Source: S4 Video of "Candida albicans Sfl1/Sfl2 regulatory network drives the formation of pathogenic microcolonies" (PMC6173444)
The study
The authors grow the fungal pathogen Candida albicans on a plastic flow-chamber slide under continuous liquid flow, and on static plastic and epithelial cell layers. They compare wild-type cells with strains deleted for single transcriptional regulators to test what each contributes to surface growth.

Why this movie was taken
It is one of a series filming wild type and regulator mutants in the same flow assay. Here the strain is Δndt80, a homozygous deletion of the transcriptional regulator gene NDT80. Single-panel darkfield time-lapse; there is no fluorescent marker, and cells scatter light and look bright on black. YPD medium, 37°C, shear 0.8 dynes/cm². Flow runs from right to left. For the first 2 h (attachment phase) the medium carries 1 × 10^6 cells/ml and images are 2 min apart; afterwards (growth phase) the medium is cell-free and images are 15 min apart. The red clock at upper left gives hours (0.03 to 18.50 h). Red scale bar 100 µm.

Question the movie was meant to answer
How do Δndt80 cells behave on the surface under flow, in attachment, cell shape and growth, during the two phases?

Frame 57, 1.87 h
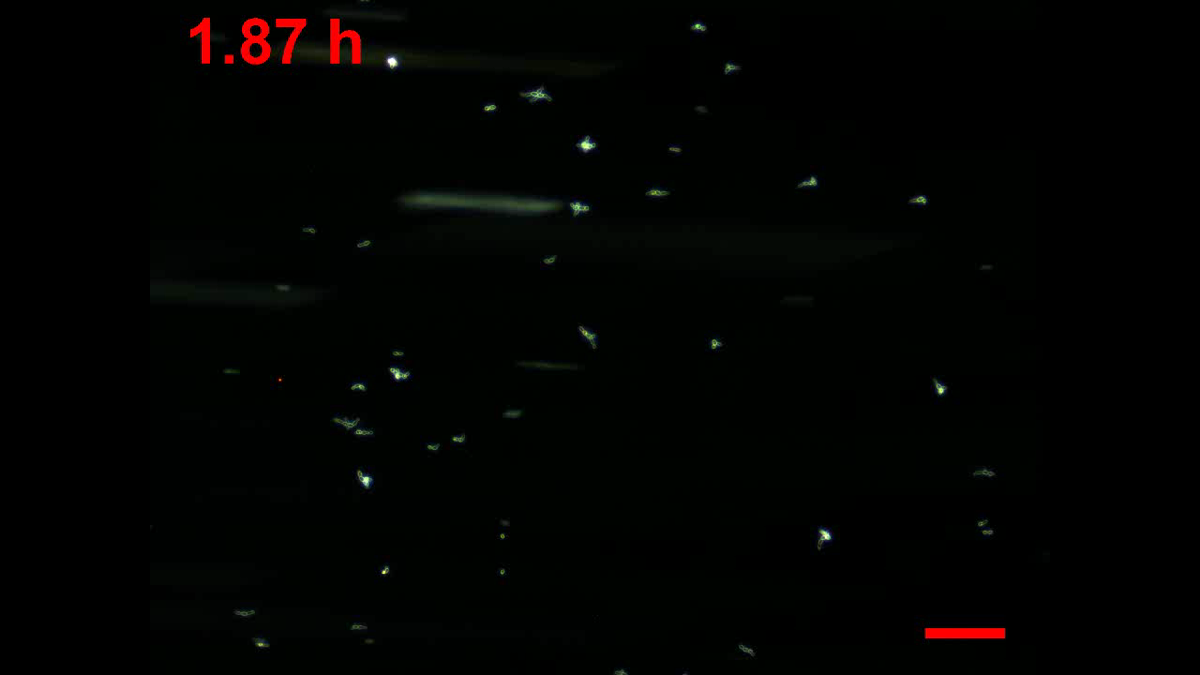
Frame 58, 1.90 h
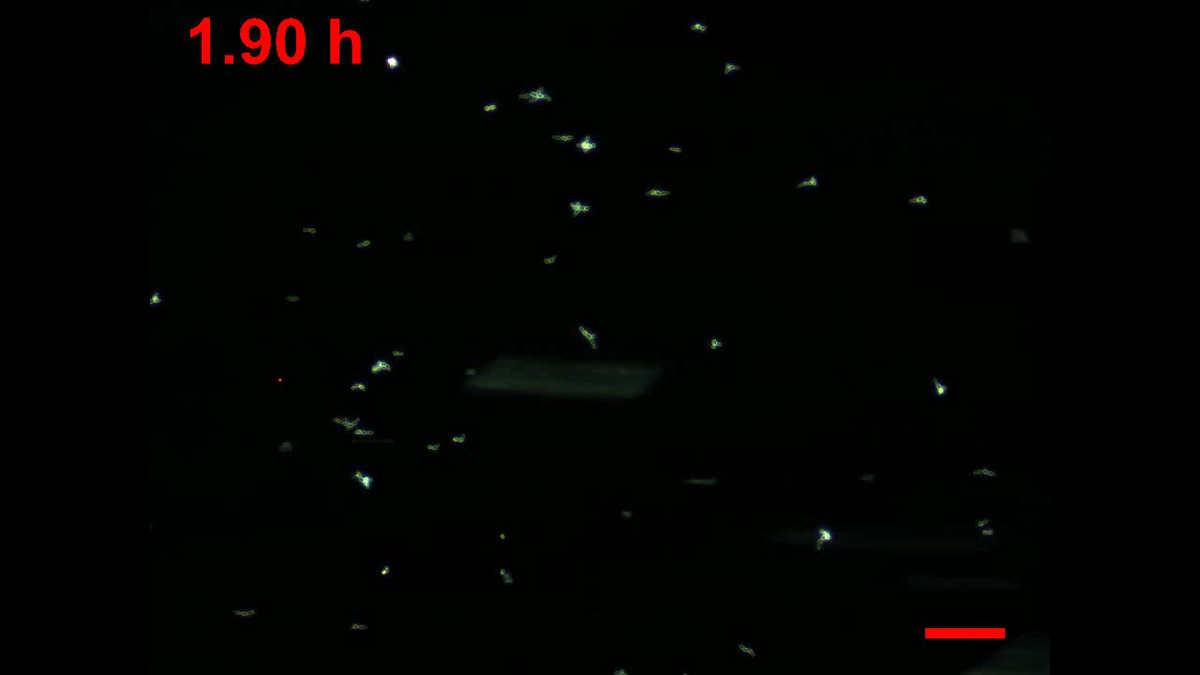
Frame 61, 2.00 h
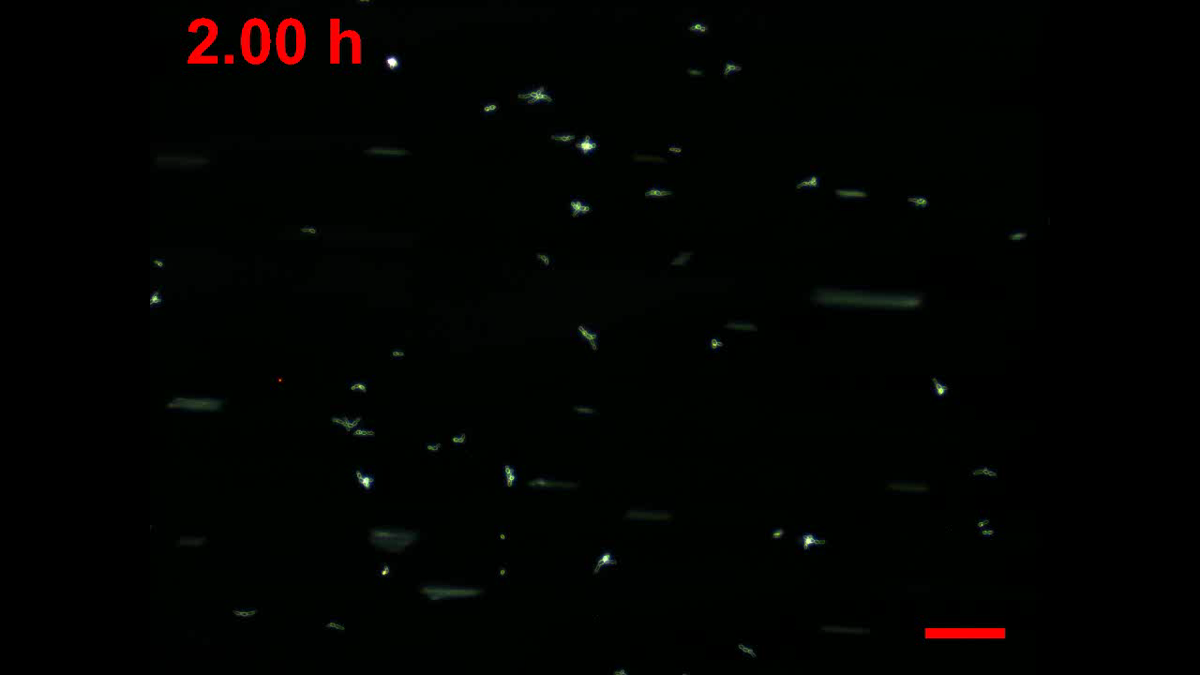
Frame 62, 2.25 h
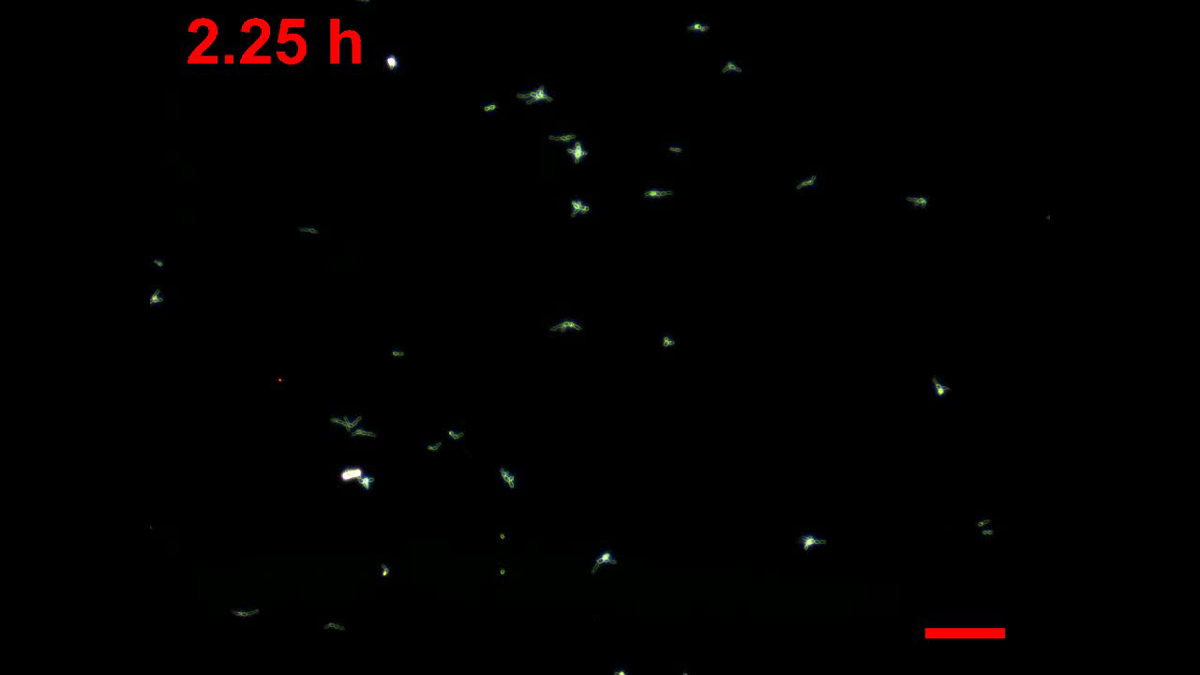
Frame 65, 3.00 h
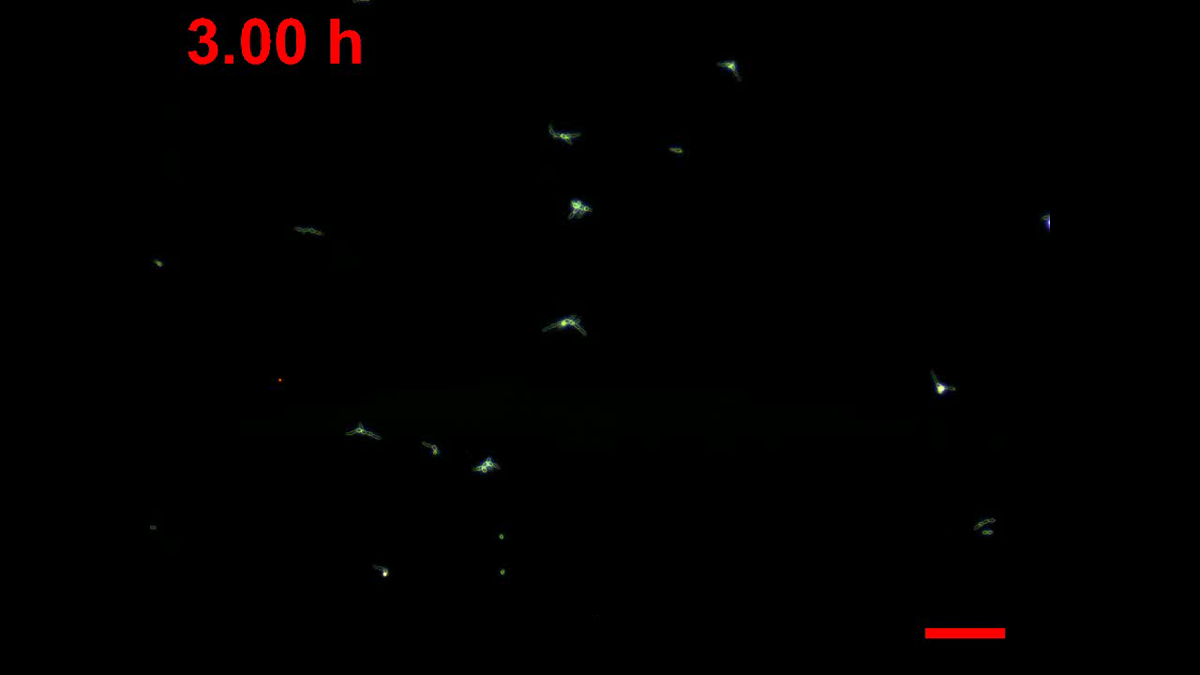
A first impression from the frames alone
The field empties completely while the last founders are still lengthening, and mostly well after the feed change. Seen: about 30 bodies at 2.25 h fall to about 17 at 3.00 h, seven at 3.25 h, four at 4.00 h and none at 4.25 h. The arched mid-field chain grew from about 38 to 54 µm by 3.00 h, and the lower outlet-side pair grew from about 26 to 39 µm just before it was lost. Only about four established groups went in the interval that included the feed change, so the change alone is a poor explanation. Inference: retention fails as chains grow, either because new daughters add drag but few anchors or because founder bonds age. A retention defect that develops after attachment is more specific than 'attaches poorly'.

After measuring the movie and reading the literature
Yeast lacking Ndt80 grow, then wash off
In this one movie, yeast lacking Ndt80 kept lengthening on the plastic while all of the settled founders were washed away between 2 and 4.25 hours, faster than before the feed was changed, but neither growth nor a flow disturbance is shown to be the cause.

No test of cause could be run: there is one Δndt80 movie, no growth-arrested or restored strain, and no flow record. What follows is what was counted.

Wild-type Candida in this chamber germinate and build microcolonies. Cells lacking Ndt80 attach sparsely, bud into short chains, and go. Bodies fall from 31 at 2.25 h to 17 at 3.00 h, 8-9 at 3.25 h, 3 in full view at 4.00 h and no founder at 4.25 h. Chains lengthen until they leave: the arched one from 38 to 54 µm, the last pair from 13-17 to 34-38 µm. About 4-5 of 31 left across the feed change, so most went later.

Loss speeds up. Settled cells left at 0.54-0.61 per hour during seeding. After 2.25 h, 30 losses occurred in 107 founder-intervals, where that rate predicts 13.7. One interval, 3.00-3.25 h, took 9 of 15; without it the excess remains, 21 of 92 against 11.8. So the reader's 'retention worsens after attachment' has support in this movie.

That growth causes it does not. Lost founders were longer when all intervals are pooled (p = 0.03), but only because of 2.25-2.50 h; from 2.50 h on there is no effect (23 losses, p = 0.25). Three of three non-growing bodies went in the 3.00-3.25 h interval, though they had survived until then and the contrast is not significant. Of three late settlers that stayed a while, one grew, slid and left; two left with little or no growth. Bond age and clock time cannot be separated from size.

Other movies add a caution. Wild type loses 83% of its lost components in 9 of 31 intervals; Δefg1 loses 92 of 119 at once; Δsfl1 and Δsfl2 also show mass losses. Δrob1 shows none above 19%. Flow disturbances could explain this, but that is inference. In Δndt80 only one interval looks like such an event, and the remaining losses fit a steady rate (p = 0.66).

The paper already says that these cells 'failed to remain adhered over time' and adhere poorly, without a time course. The same group later named adhesion maintenance as a step separate from attachment and placed Δefg1 there. What is left is one movie's loss schedule, and the point that the body on the slide at 18 h settled at about 15.75 h. Replicates with logged flow and a growth-arrested arm would decide.

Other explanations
1. Retention fails because chains grow (about 20%). For: loss rises with time; pooled within intervals, lost founders were longer (30 losses, p = 0.03); one late settler grew from 66 to 491 µm² between 15.75 and 19.25 h, slid downstream in steps, and was gone at 19.50 h. Non-growing specks lost 0 of 9 body-intervals before 3.00 h against 15 of 64 for others (p = 0.19). Against: the size effect comes from 2.25-2.50 h (7 losses, p = 0.005); it is absent from 2.50 h on (23 losses, p = 0.25) and in 2.50-3.25 h (17 losses, p = 0.55); size did not predict loss before 2 h (15 losses, p = 0.31) or in Δsfl2 (44, p = 0.26). Three of 3 non-growers left in one interval, and 2 of 3 long-staying late settlers left with little or no growth (about 130-150 µm² for 0.75 h; about 201-217 µm² for 2 h). In WT bursts lost pieces were smaller than kept ones (kept ones include clumps).
2. Bonds age, or a delayed response to cell-free medium (about 20%). For: the rise after 2 h. Against: nothing decisive; age, size and clock time run together.
3. Feed change alone (under 5%): about 4-5 of 31 lost across it, near the earlier rate.
4. Imaging artefact (under 5%): survivors stay in place and sharp; no repeated frames; fixed red pixel persists.
5. End of replenishment contributes, but 0.55/h alone predicts about 30% left at 4.25 h (inference); 0 were left.

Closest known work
Nearest: PMC6707306 (opened passages), same group and rig design at 23 °C. Same: splits initial attachment from 'adhesion maintenance'; Δefg1 and Δbcr1 reported normal in initial adhesion and defective in maintenance. Differs: biomass rates, not single founders; no Δndt80 in passages read. Left as new: only the time course of founder loss in Δndt80, n = 1 movie.
PMC5715965 (opened passages): same rig; WT at 37 °C has about 4-fold higher normalized detachment in attachment, and early hyphal detachment; loss described as continuous, not in bursts.
PMC6249646 (opened passages): ndt80Δ makes chains of elongated cells, a separation defect, and fails to form hyphae; no flow retention in passages read.
PMC2647545 (opened passages): abrupt loss of adhesion of early biofilm under flow.
PMC3280983 (opened passages): flow-cell adherence screen; no ndt80 passage returned.
PMC13123709, PMC13399525 (abstracts only): Ndt80 needed for biofilm.

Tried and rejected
My own first reading, that Δndt80 loss is generally bursty: narrowed to one interval, because without it dispersion is ordinary (p = 0.66). Including 4.00-4.25 h (3 of 3) gives p = 0.004, but that depends on three bodies. Constant 0.55/h throughout: rejected. Length as driver: initial p = 0.015 (area 0.005) weakened to 0.03 without newcomers and the merged clump, and vanished from 2.50 h on. Automatic losses at 3.00-3.25 h: 11, reduced to 10 of 16 bodies and 9 of 15 founders because one slid. Linking after 2 h was curated by hand and not blinded. Specks as hot pixels: rejected, they appear mid-movie with blurred profiles and vanish to zero. Hidden dim survivors or repeated frames: none. The odd registration shift at 3.00-3.25 h reflects few shared bodies. WT and Δefg1 component counts merge touching cells, so they are not cell counts.

